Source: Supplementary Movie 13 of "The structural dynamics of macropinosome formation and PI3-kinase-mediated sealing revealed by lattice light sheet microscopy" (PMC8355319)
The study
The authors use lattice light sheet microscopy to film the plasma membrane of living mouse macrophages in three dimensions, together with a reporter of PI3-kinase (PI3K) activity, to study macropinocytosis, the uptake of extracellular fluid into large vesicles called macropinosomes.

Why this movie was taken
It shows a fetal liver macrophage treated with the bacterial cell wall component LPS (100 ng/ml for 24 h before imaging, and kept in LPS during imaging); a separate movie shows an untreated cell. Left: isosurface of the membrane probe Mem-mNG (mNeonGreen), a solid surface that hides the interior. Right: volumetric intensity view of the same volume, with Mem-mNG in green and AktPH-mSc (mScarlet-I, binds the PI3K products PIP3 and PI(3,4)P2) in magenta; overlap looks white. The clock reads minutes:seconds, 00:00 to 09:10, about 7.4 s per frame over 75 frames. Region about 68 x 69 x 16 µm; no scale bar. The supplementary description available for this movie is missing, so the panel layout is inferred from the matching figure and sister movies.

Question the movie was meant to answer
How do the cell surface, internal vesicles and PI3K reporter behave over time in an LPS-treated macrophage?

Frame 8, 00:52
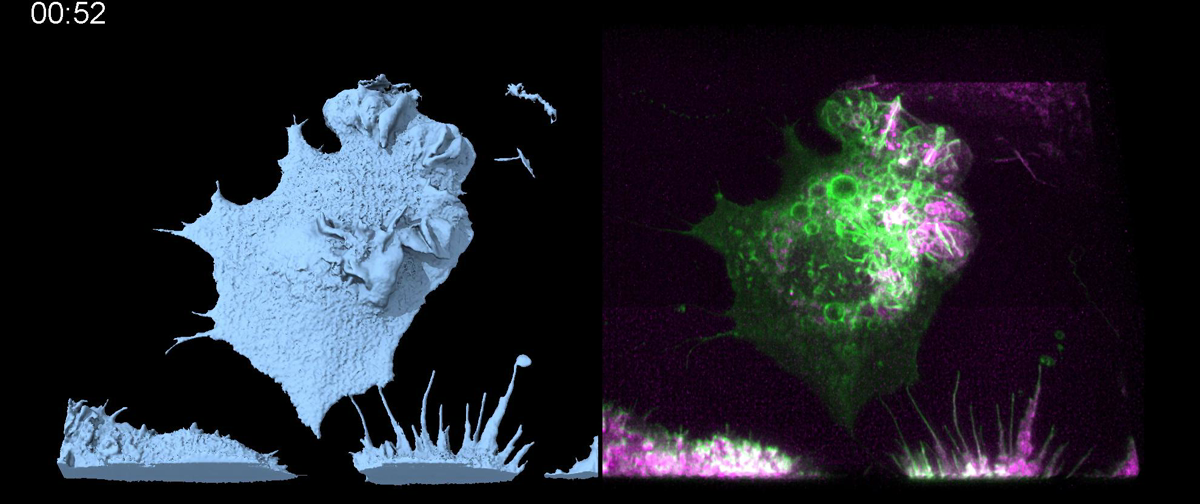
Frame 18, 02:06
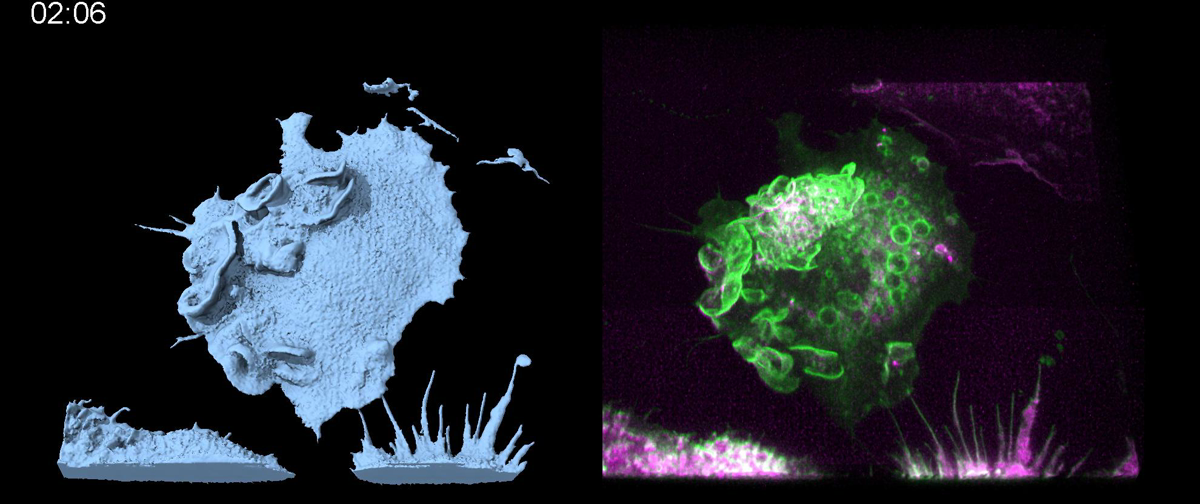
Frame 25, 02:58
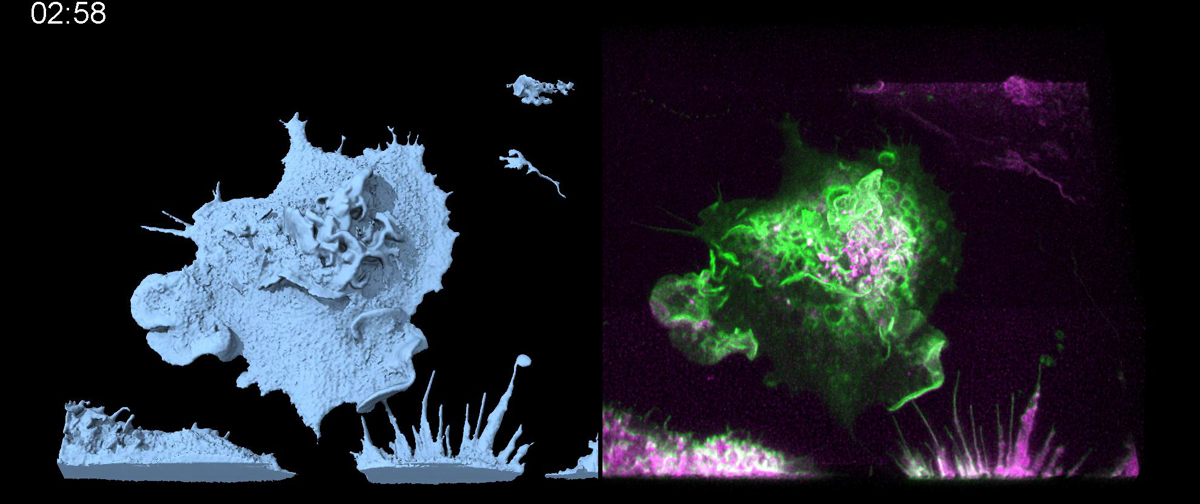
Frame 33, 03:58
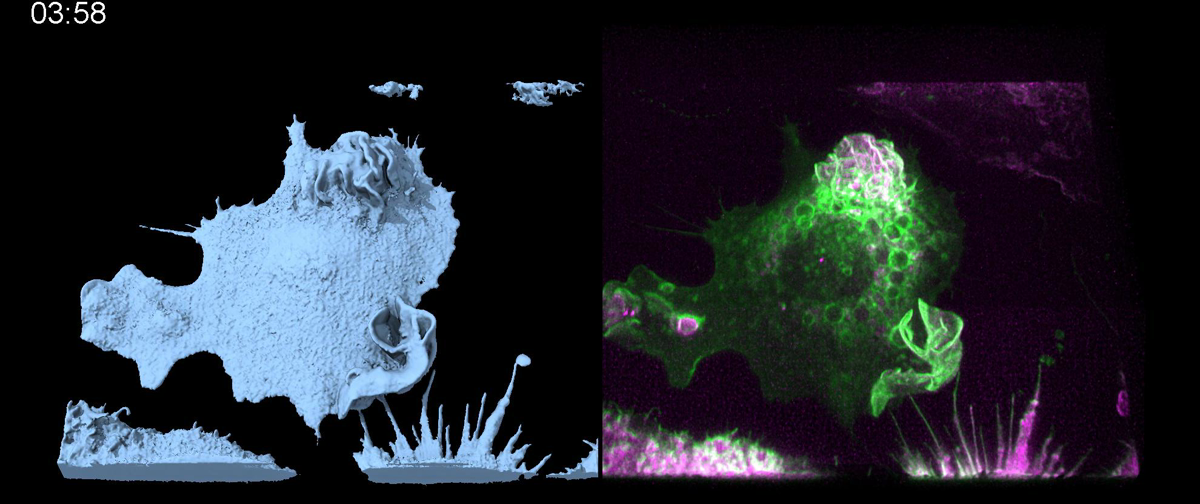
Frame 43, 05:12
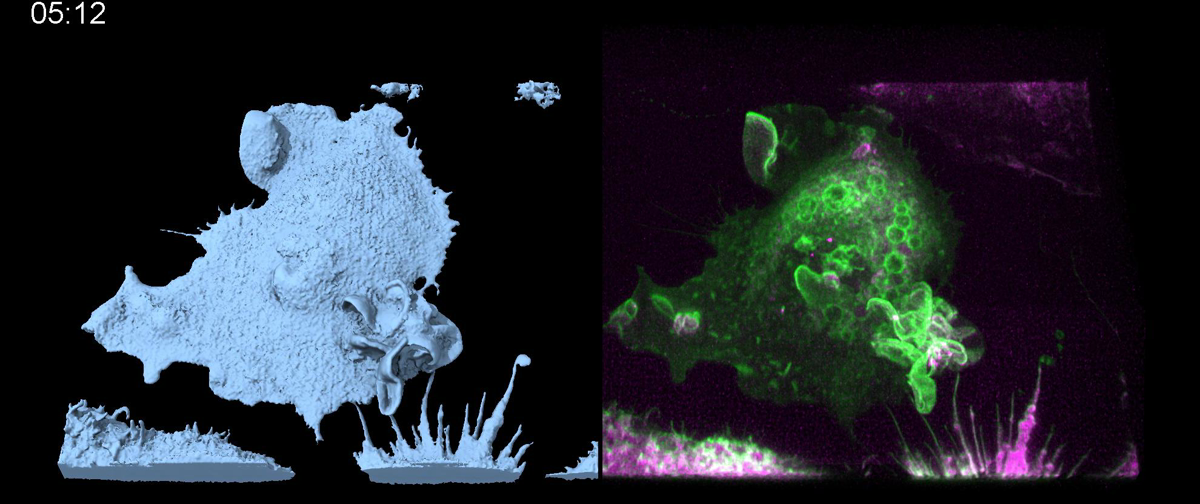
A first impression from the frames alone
One AktPH-rich ruffling domain appears to travel a curved path and return near the starting pole. Seen: an AktPH-rich cluster appears over the cell opposite the first dome by about 01:44, crosses the centre by 02:58, turns toward the original pole by 03:20-03:35, and forms a new dome there by 03:58. Its turning path is curved rather than straight and stays recognisable for about 2.5 min. The site active at 00:00 is active again about 4 min later. Membrane ahead gains folds while membrane behind flattens. Inference: this resembles a wave in an excitable PI3K-actin medium that re-enters recovered membrane, rather than unrelated ruffles. Retrograde flow alone does not easily explain the turn. It could also be several patches switching on in sequence.

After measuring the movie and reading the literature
A ruffling patch circles back across a macrophage
In one macrophage exposed to a bacterial cell wall component, a patch of folded membrane with high PI3-kinase signal moves along a curved path over the cell and returns near the starting spot, which the authors themselves describe in the movie's legend.

What could not be tested comes first: only one LPS cell is supplied (1 of 1 shows the event), there is no actin channel, no perturbation of this cell and no 3D data to map the surface. The cause of the motion is therefore open, and no formal fixed-patch null was fitted.

A macrophage kept in LPS carries a dense patch of membrane folds rich in AktPH, the reporter of PI3-kinase products. The first reader saw it travel a curved path and come back, and the pixels agree. From 01:52 to about 04:00 one connected domain moves from the upper left, over the upper side of the nucleus to the right, then turns up to the edge, ending about 19 px from the centre of the first dome. Overlap with the previous frame is 79-95 per cent. Along the path, signal rises in front and falls behind in order, at about 12 px per frame on average, roughly 0.23 um/s if the stated field width sets the scale. The surface panel shows folds there. Their correlation with AktPH is near zero at f14-f16 and reaches 0.70 by f28-30; the membrane channel does as well or better. There are no splices. The cell outline drifts about 29 px in the opposite direction.

Some details need changing. The patch starts beside the first dome's former area, at the upper left, at about 01:21-01:37, not opposite it. The first domain had gone clockwise to the right edge and was fading there as a separate component; the second went counter-clockwise. A single rotating wave from frame 1 is unlikely. There is one pass. The first dome site is active again after 3-4 minutes, which fits recovery but does not prove it. The path is about two patch widths, steps range from 3 to 23 px, and fold texture around the nucleus showed no consistent rotation, so recruitment of neighbouring ruffles may contribute.

In 0 of 4 other fluorescence movies, none LPS-treated, did I see a comparable circuit, by eye on sampled frames.

The source paper already reports the event. The description of Movie 13 says the activity moves counterclockwise over the nucleus and back to the initial location; the text says patches migrated around the dorsal surface, and Fig. 7a,b shows stills. The background's statement that this description is missing was wrong. Spiral dorsal ruffles are known in fibroblasts, PI3K-dependent propagating ruffles in MEFs. What remains is a rough speed and a re-activation time from one cell. The observation is real, and it is in the source.

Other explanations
1. Several adjoining fixed patches switching on in sequence. For: clustered peak times, uneven steps (17-23 px at f22-24). Against: intermediate path points have intermediate rise and fall times. No formal fit of a fixed-patch model was run; about 0.12. Recruitment of new ruffles at the front is compatible with the best explanation.
2. Retrograde flow or bulk drift. For: folds lean and move. Against: the path turns and ends at the edge; outline drift is left and down, opposite to the patch's net motion. About 0.05. Individual folds were not tracked.
3. Rendering or projection artefact. For: early frames f14-f16 show no fold correlation. Against: the surface panel shows folds appearing at the same place by eye and correlation later reaches 0.70; no splices. About 0.03.
4. Re-entrant rotor. For: site active again after 3-4 min; spiral ruffle waves in fibroblasts take 5-10 min per turn. Against: reversed direction and separate start. About 0.1, as a claim about cause rather than about the moving patch.

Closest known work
NEAREST: PMC8355319 (source, opened): same cell, same event, described in words. Left over here: only a rough speed, a local re-activation time and the explicit angular record of the reversal (the reversal itself is in the legend as a change of direction).
PMC4289068 (opened, passages): circular dorsal ruffles in fibroblasts as waves in an active medium, with rare spirals (5-10 min per rotation), annihilation and translocation. Same: ruffles that travel and return over minutes. Differs: fibroblasts, ring-shaped actin waves mostly avoiding the nucleus; here a broad AktPH patch over its upper side.
PMC5902610 (opened, passages): RAB35-p85/PI3K-dependent circular dorsal ruffles as recurrent propagating waves in MEFs, about every 20 min. Differs: cell type, stimulus, time scale.
PMC7616836 (opened, passages): stalled-wave model, PIP3 domains ringed by actin polymerization in Dictyostelium. Differs: cup formation, not a circuit around a macrophage.
PMC12111861 (opened, passages): review of actin waves in phagocytes, including PIP3/F-actin waves in Dictyostelium. Differs: not this LPS dorsal patch.
PMC5481797 (not opened; abstract only): circular dorsal ruffles as propagating actin fronts in a bistable system.

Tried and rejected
NOT RUN OR NOT POSSIBLE: AktPH:Mem-mNG maps on a segmented 3D surface (only rendered, saturated projections supplied); actin reporter; a second LPS cell; drug test during the event; a formal fixed-patch or random-relocation null; tracking of single folds; quantitative tracking of the other movies.
CAME OUT AGAINST OR EMPTY: angular shift of fold texture around the nucleus showed no consistent rotation (sums -15, 0, -5 deg), though the fixed cell outline and side ruffles contribute and this measure was not shown to detect a known rotation. AktPH-fold correlation absent at f14-f16. Constant speed not supported.
OTHER: AktPH peak angle jumps from 160 to 5 deg at f24-25 because the path passes near the chosen centre, so the path kymograph was preferred. A first kymograph script failed and was rerun. Panel offset is 99 px by median with single-frame estimates 94-104, so fold comparisons are approximate. Rotor from frame 1 rejected on direction reversal.

